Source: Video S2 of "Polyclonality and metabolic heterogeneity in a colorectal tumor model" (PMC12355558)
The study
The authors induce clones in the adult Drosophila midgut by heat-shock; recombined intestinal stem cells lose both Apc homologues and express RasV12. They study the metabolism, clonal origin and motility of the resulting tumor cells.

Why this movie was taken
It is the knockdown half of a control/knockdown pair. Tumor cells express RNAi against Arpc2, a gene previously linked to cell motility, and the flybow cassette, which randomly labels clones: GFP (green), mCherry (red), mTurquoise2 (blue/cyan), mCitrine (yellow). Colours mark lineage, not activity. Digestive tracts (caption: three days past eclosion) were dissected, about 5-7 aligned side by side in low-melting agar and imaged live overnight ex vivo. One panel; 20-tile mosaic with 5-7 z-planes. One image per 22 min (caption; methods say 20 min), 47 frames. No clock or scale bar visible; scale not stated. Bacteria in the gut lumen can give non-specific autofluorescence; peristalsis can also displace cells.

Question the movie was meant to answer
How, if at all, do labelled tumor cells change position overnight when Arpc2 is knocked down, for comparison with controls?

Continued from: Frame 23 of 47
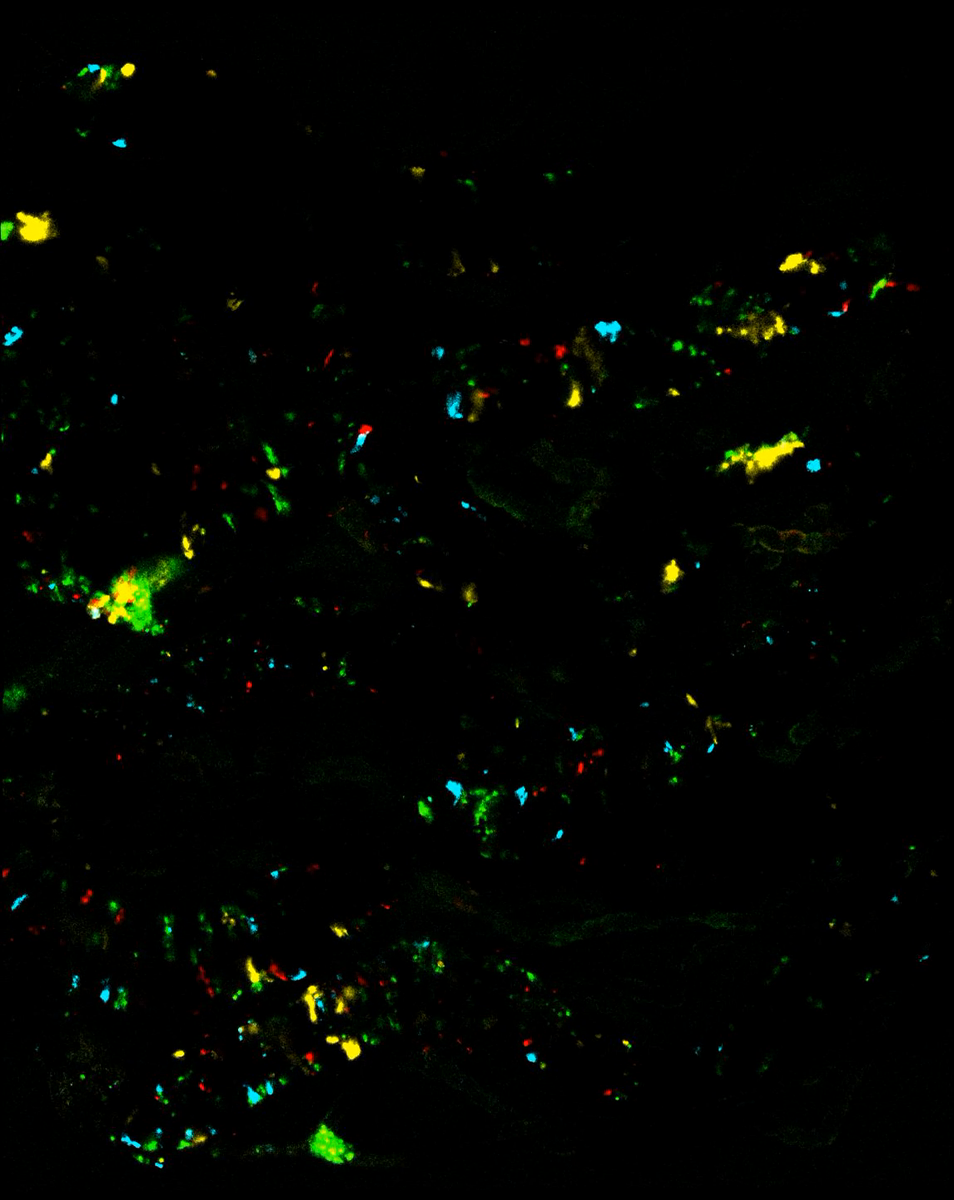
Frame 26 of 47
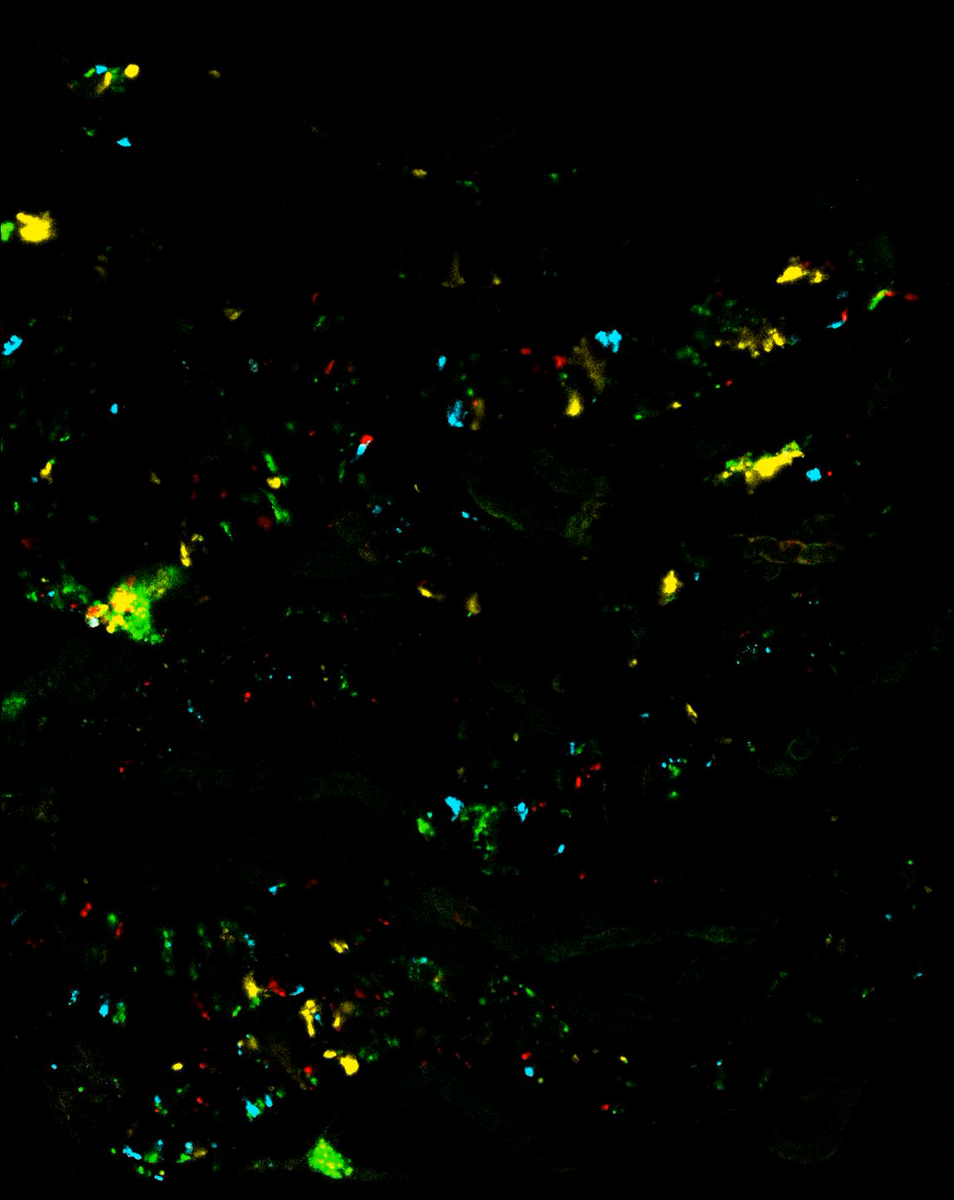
The tumor cells make little headway relative to their neighbours over these roughly 66 minutes, but one now appears to break up. In the mid-right gut, the lobed mTurquoise2 cell resolves into two and then about three small round bodies spread over the adjoining GFP cells. Round pieces of unequal size suggest fragmentation of a dying cell more than division, although no death marker reports this and several overlapping cells could have separated. A second mTurquoise2 cell shrinks, and the branched mCitrine cell beside it fades to a dim remnant, while another mCitrine cell nearby stays bright. Local failing health therefore looks as likely as a depth shift, and process extension gains no support.

Most displacement comes as one step in the last interval: cells of all lineages shift the same way, hardly at all in the uppermost gut, clearly in the middle ones and nearly twice as far in the lowest. The amount changes abruptly from one level of the field to the next, not gradually along each gut, so realignment of the mosaic tiles is likelier than muscle contraction or creeping agar. Local neighbour order survives it.

The two mCitrine bodies near the middle gut are only slightly farther apart. Limited motility remains compatible with Arpc2 loss, but attributing it to the knockdown requires the control.

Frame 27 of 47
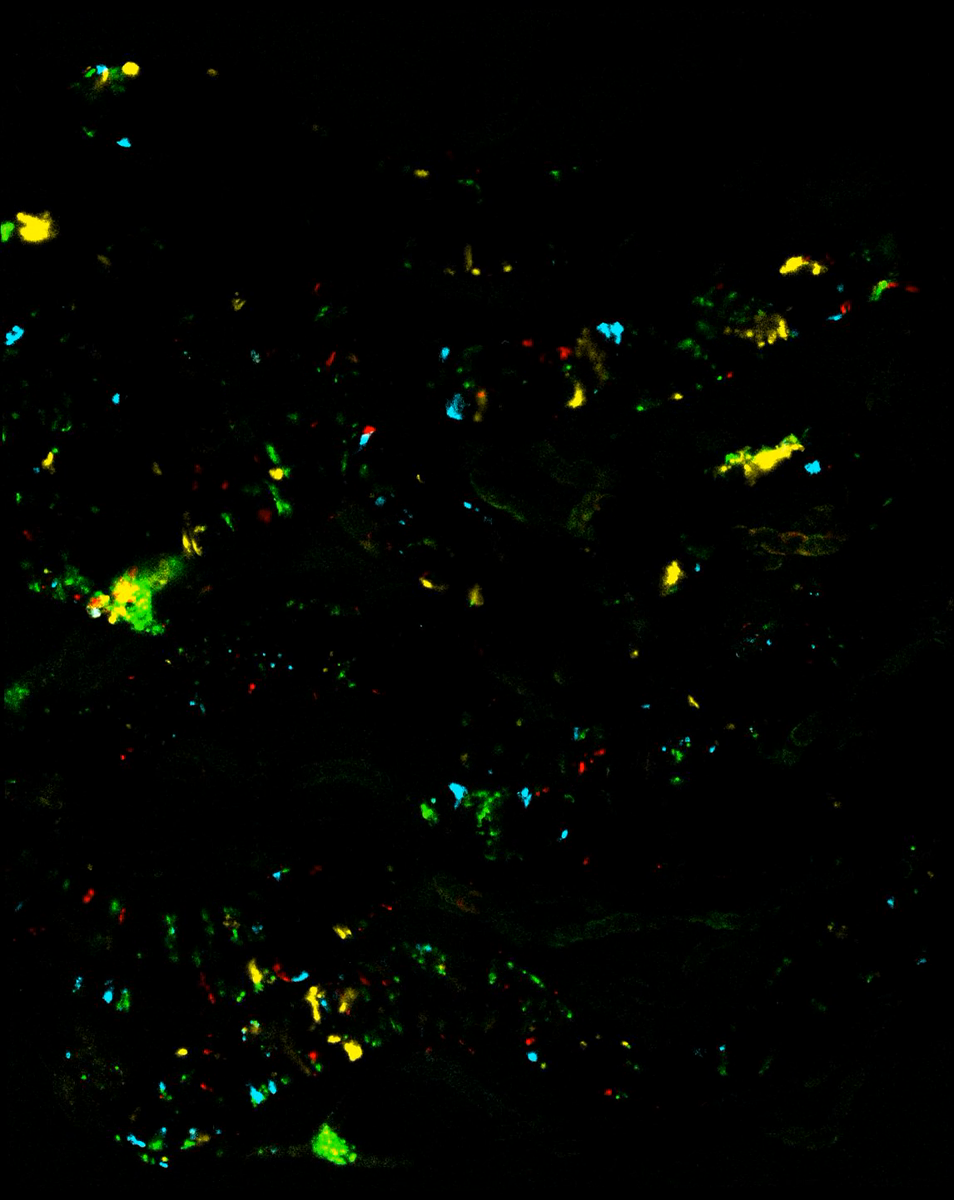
The tumor cells are carried back together: over about 22 minutes, separate guts shift toward the uppermost gut, undoing the step of the interval before, while the uppermost gut barely moves. The lower guts again move farther than the middle ones, but mCherry, mTurquoise2, GFP and mCitrine neighbours keep their order. Muscle contraction would not coordinate separate guts or reverse so exactly, and agar would not creep one way and then the other. Displacement again changes in abrupt steps at the same levels across the whole field, so mosaic realignment is the likeliest cause, and no cell has travelled.

Some outlines change beyond this shift. In the lower-left gut, an mTurquoise2 cell becomes longer and curved beside an mCherry cell, while another mTurquoise2 cell nearby dims. The lobed mCitrine cell in the upper-right gut keeps its form apart from losing a faint upper lobe, which favours a small change of focus over remodelling. The two mCitrine bodies near the middle gut keep about the same separation in this interval.

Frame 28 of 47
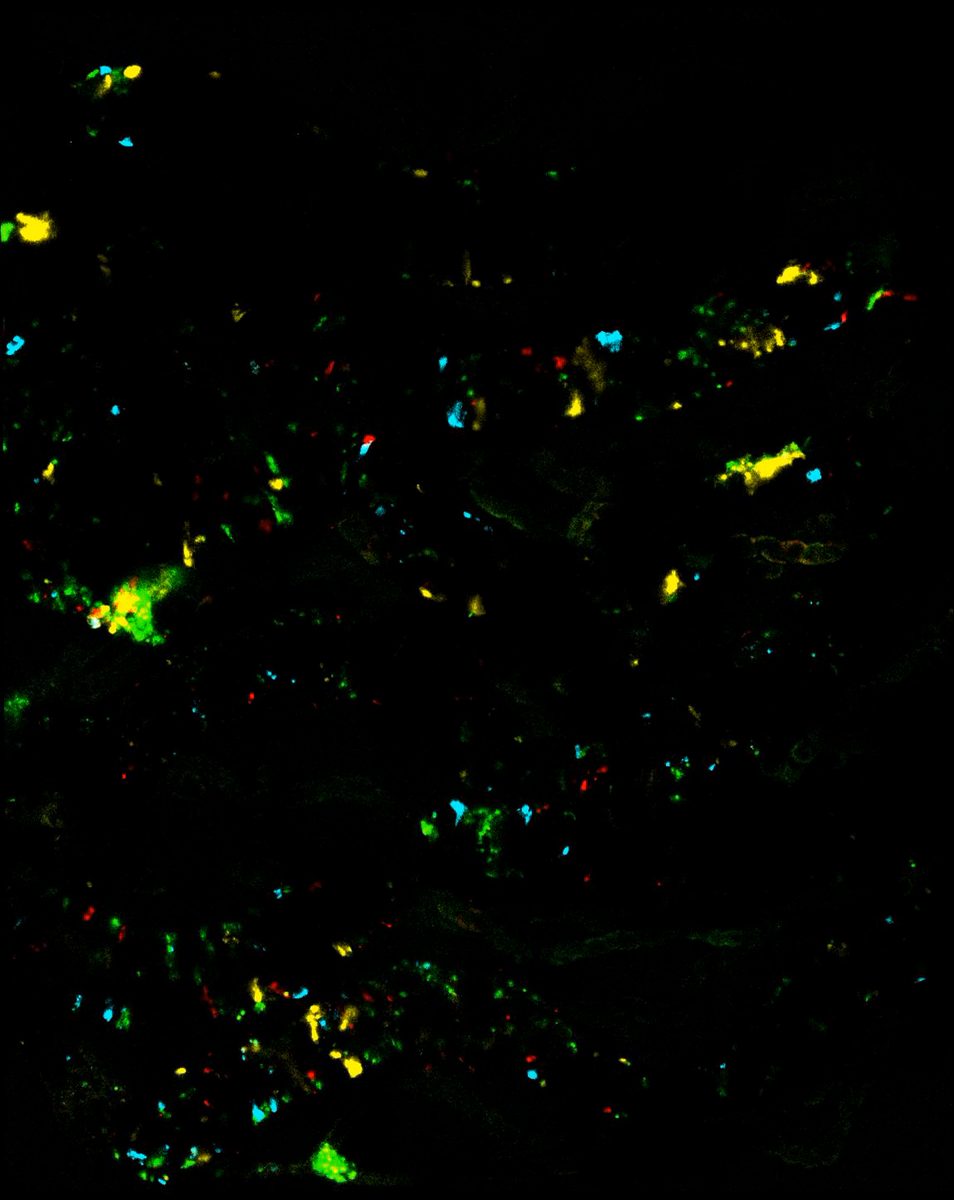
The tumor cells gain no ground on their neighbours; the guts simply swing back again, away from the uppermost gut. The uppermost gut barely moves, the guts below move together and the lowest ones about twice as far, with mCherry, mTurquoise2, GFP and mCitrine cells keeping their order. The amount jumps at the same levels across the whole field, not gut by gut, so this third swing in a row is best explained by mosaic tiles being placed differently, not by muscle or agar.

Cell outlines fluctuate slightly. In the upper-right gut, the lobed mCitrine cell regains its faint upper lobe, and the mTurquoise2 cell that had lengthened in the lower-left gut shortens, so neither change has lasted. In the central gut, two nearby mTurquoise2 cells both look more tapered on the same side; a small tilt or depth change is likelier than simultaneous protrusion, though that remains possible. The two mCitrine bodies near the middle gut keep their separation over this single interval.

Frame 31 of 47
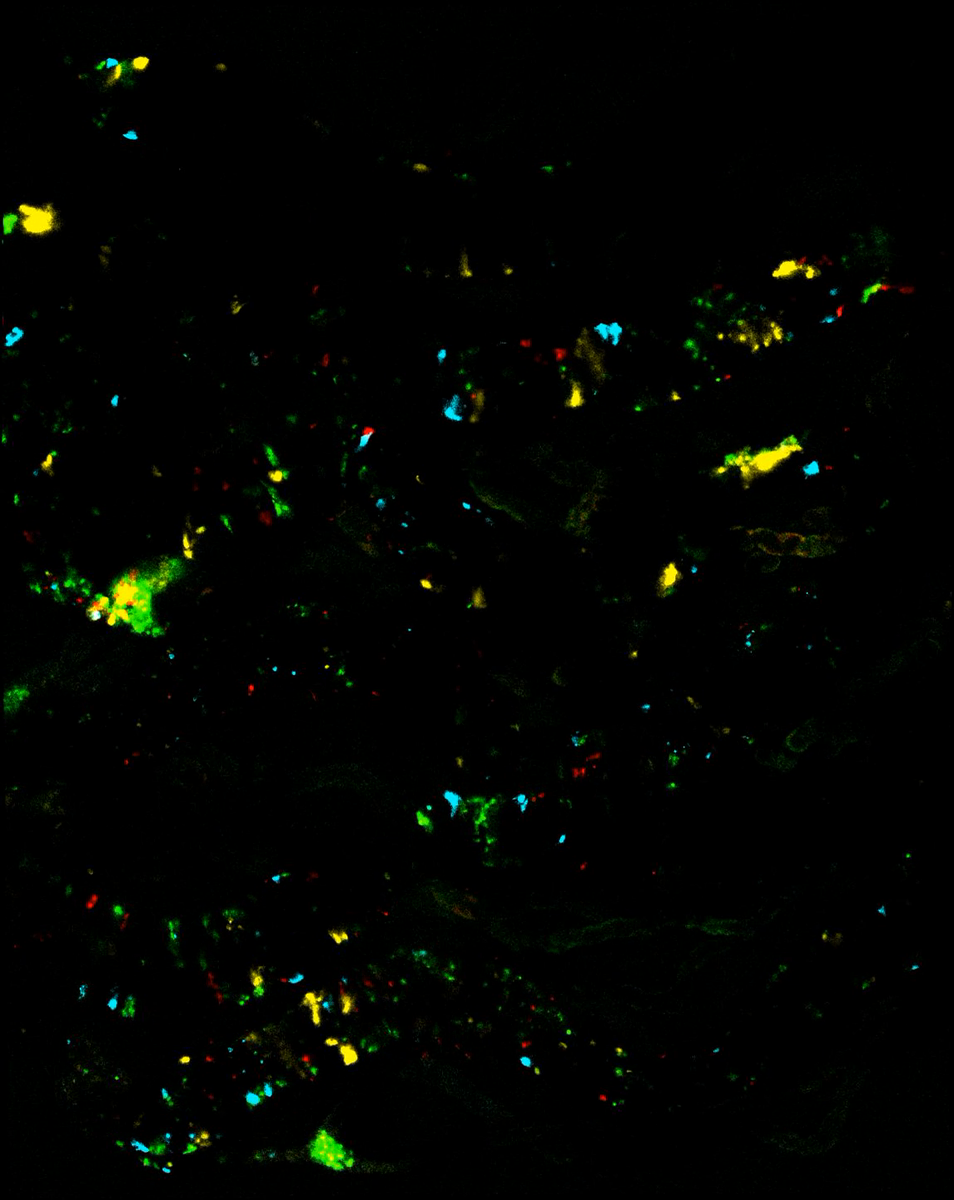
The tumor cells again largely hold their places over about 66 minutes. For the first two intervals they barely move, then in the last one every gut steps the same way. This time the uppermost gut goes along, farther than the middle guts and almost as far as the lowest, so muscle contraction within individual guts is a poor explanation. Mosaic realignment, perhaps with a shift of the mount, fits better.

One relation does change: the two mCitrine bodies near the middle gut draw roughly a tenth farther apart, and the dim one begins to clear the GFP cell it had lain against. The spacing of cells so close together should be little affected by the shared step, so this is local movement, whether creeping, separation of daughters or sliding of the tissue beneath.

Other local changes look like depth shifts or declining health. Beside the curved mTurquoise2 cell in the lower-left gut, an mCitrine cell shrinks and dims and the adjoining mCherry cell fades, while other neighbours persist. In the mid-right cluster, the small round mTurquoise2 bodies become fewer and fainter, as debris being cleared or leaving focus would. Of the two tapered mTurquoise2 cells in the central gut, the larger keeps its shape and position, so its taper isn't evidence of crawling.

Low net motility remains compatible with Arpc2 loss, but without the control it can't be attributed to it.

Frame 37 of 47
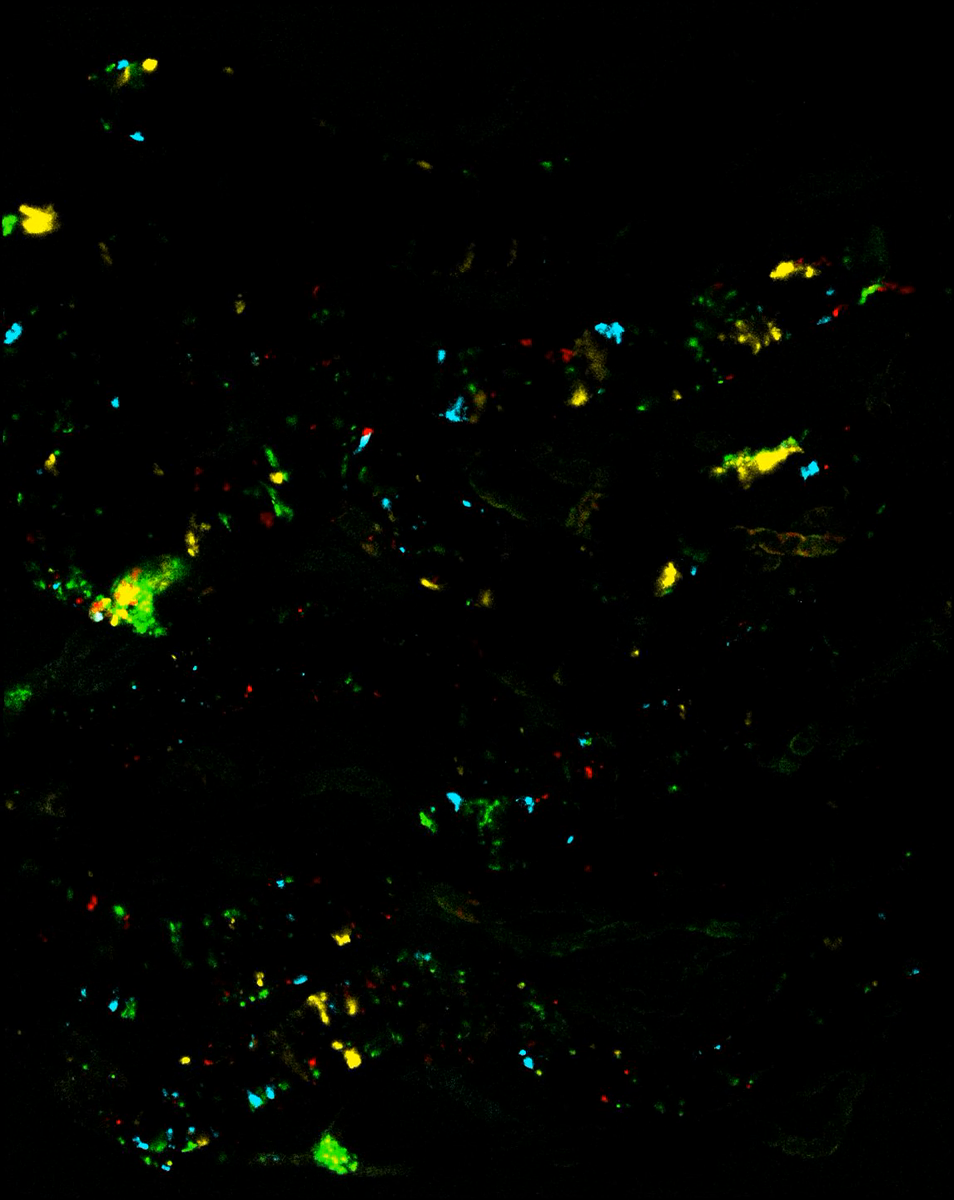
Over these roughly 132 minutes, the tumor cells keep most of their neighbour relations, with one clear exception. The dim member of the two mCitrine bodies near the middle gut continues away from its bright partner and is now well clear of the GFP cell it had overlain, while that GFP cell keeps its place. It shrinks and dims as it goes and shows no leading protrusion, so creeping is possible, but a dying cell or one carried by a different tissue layer would look similar.

Other displacement is uneven. The upper-left mixed-lineage group moves a short way along its gut, while the large mCitrine cell and its GFP neighbour below stay put. In the central gut, mTurquoise2 and GFP cells spread slightly along the tube in order. Local stretching or muscle relaxation fits this better than a mosaic shift.

Shape changes remain ambiguous. In the uppermost gut, a narrow mCitrine cell fades to a dim arc, probably by rolling or a depth shift. In the lower-left gut, mCherry cells fade while an adjoining mCitrine cell shrinks to small round bodies and nearby GFP spots persist; partial focus loss or declining health could explain this. Beside the right-hand mCitrine mass, an mTurquoise2 cell becomes two-lobed.

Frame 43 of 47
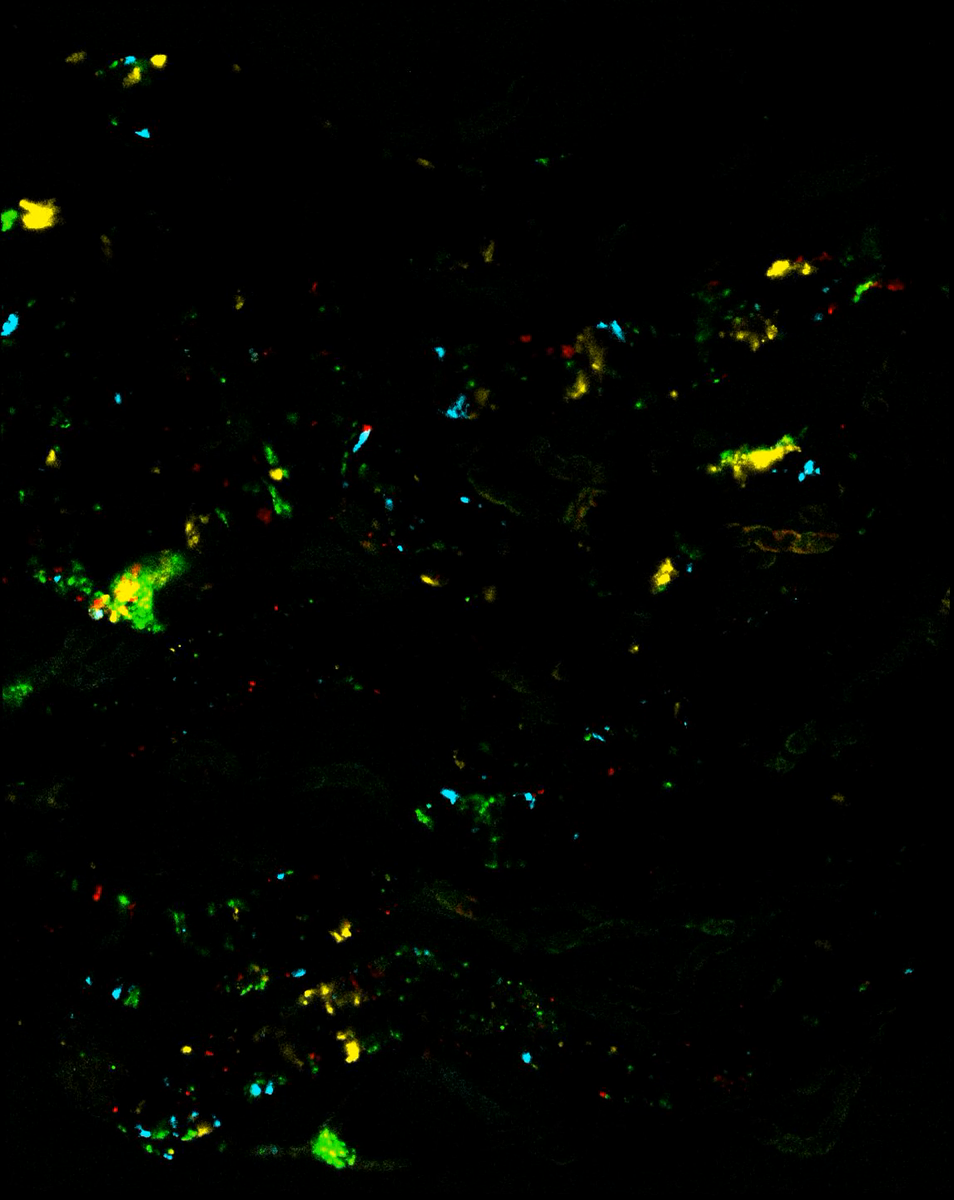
Most tumor cells stay anchored over these roughly 132 minutes, but two mTurquoise2 cells change markedly. To the right of the central GFP patch, one starts on one side of a small GFP cell, spreads over it as an irregular branched shape, and ends stretched out on the other side; an mCherry cell nearby moves the same way. Because the GFP cell hardly moves, uniform stretching of the wall explains this poorly. The mTurquoise2 cell may be creeping past it, but with loose pieces appearing around it, a dying or shed cell carried along the lumen is at least as likely.

Beside the right-hand mCitrine mass, a two-lobed mTurquoise2 cell separates into several bodies. Their unequal sizes suggest fragmentation, although division or overlapping cells cannot be excluded.

The upper-left group keeps edging along its gut, and a dim mCitrine body appears at its outer edge, with a different outline at nearly every time point, more like loose or passing material than an anchored cell. In the lower-left gut, a tall mCitrine cell widens, stands upright again, then ends broad beside its mCitrine neighbour; such reversals fit muscle-driven tilt or a changing focal plane better than directed protrusion. The two mCitrine bodies near the middle gut draw only slightly farther apart.

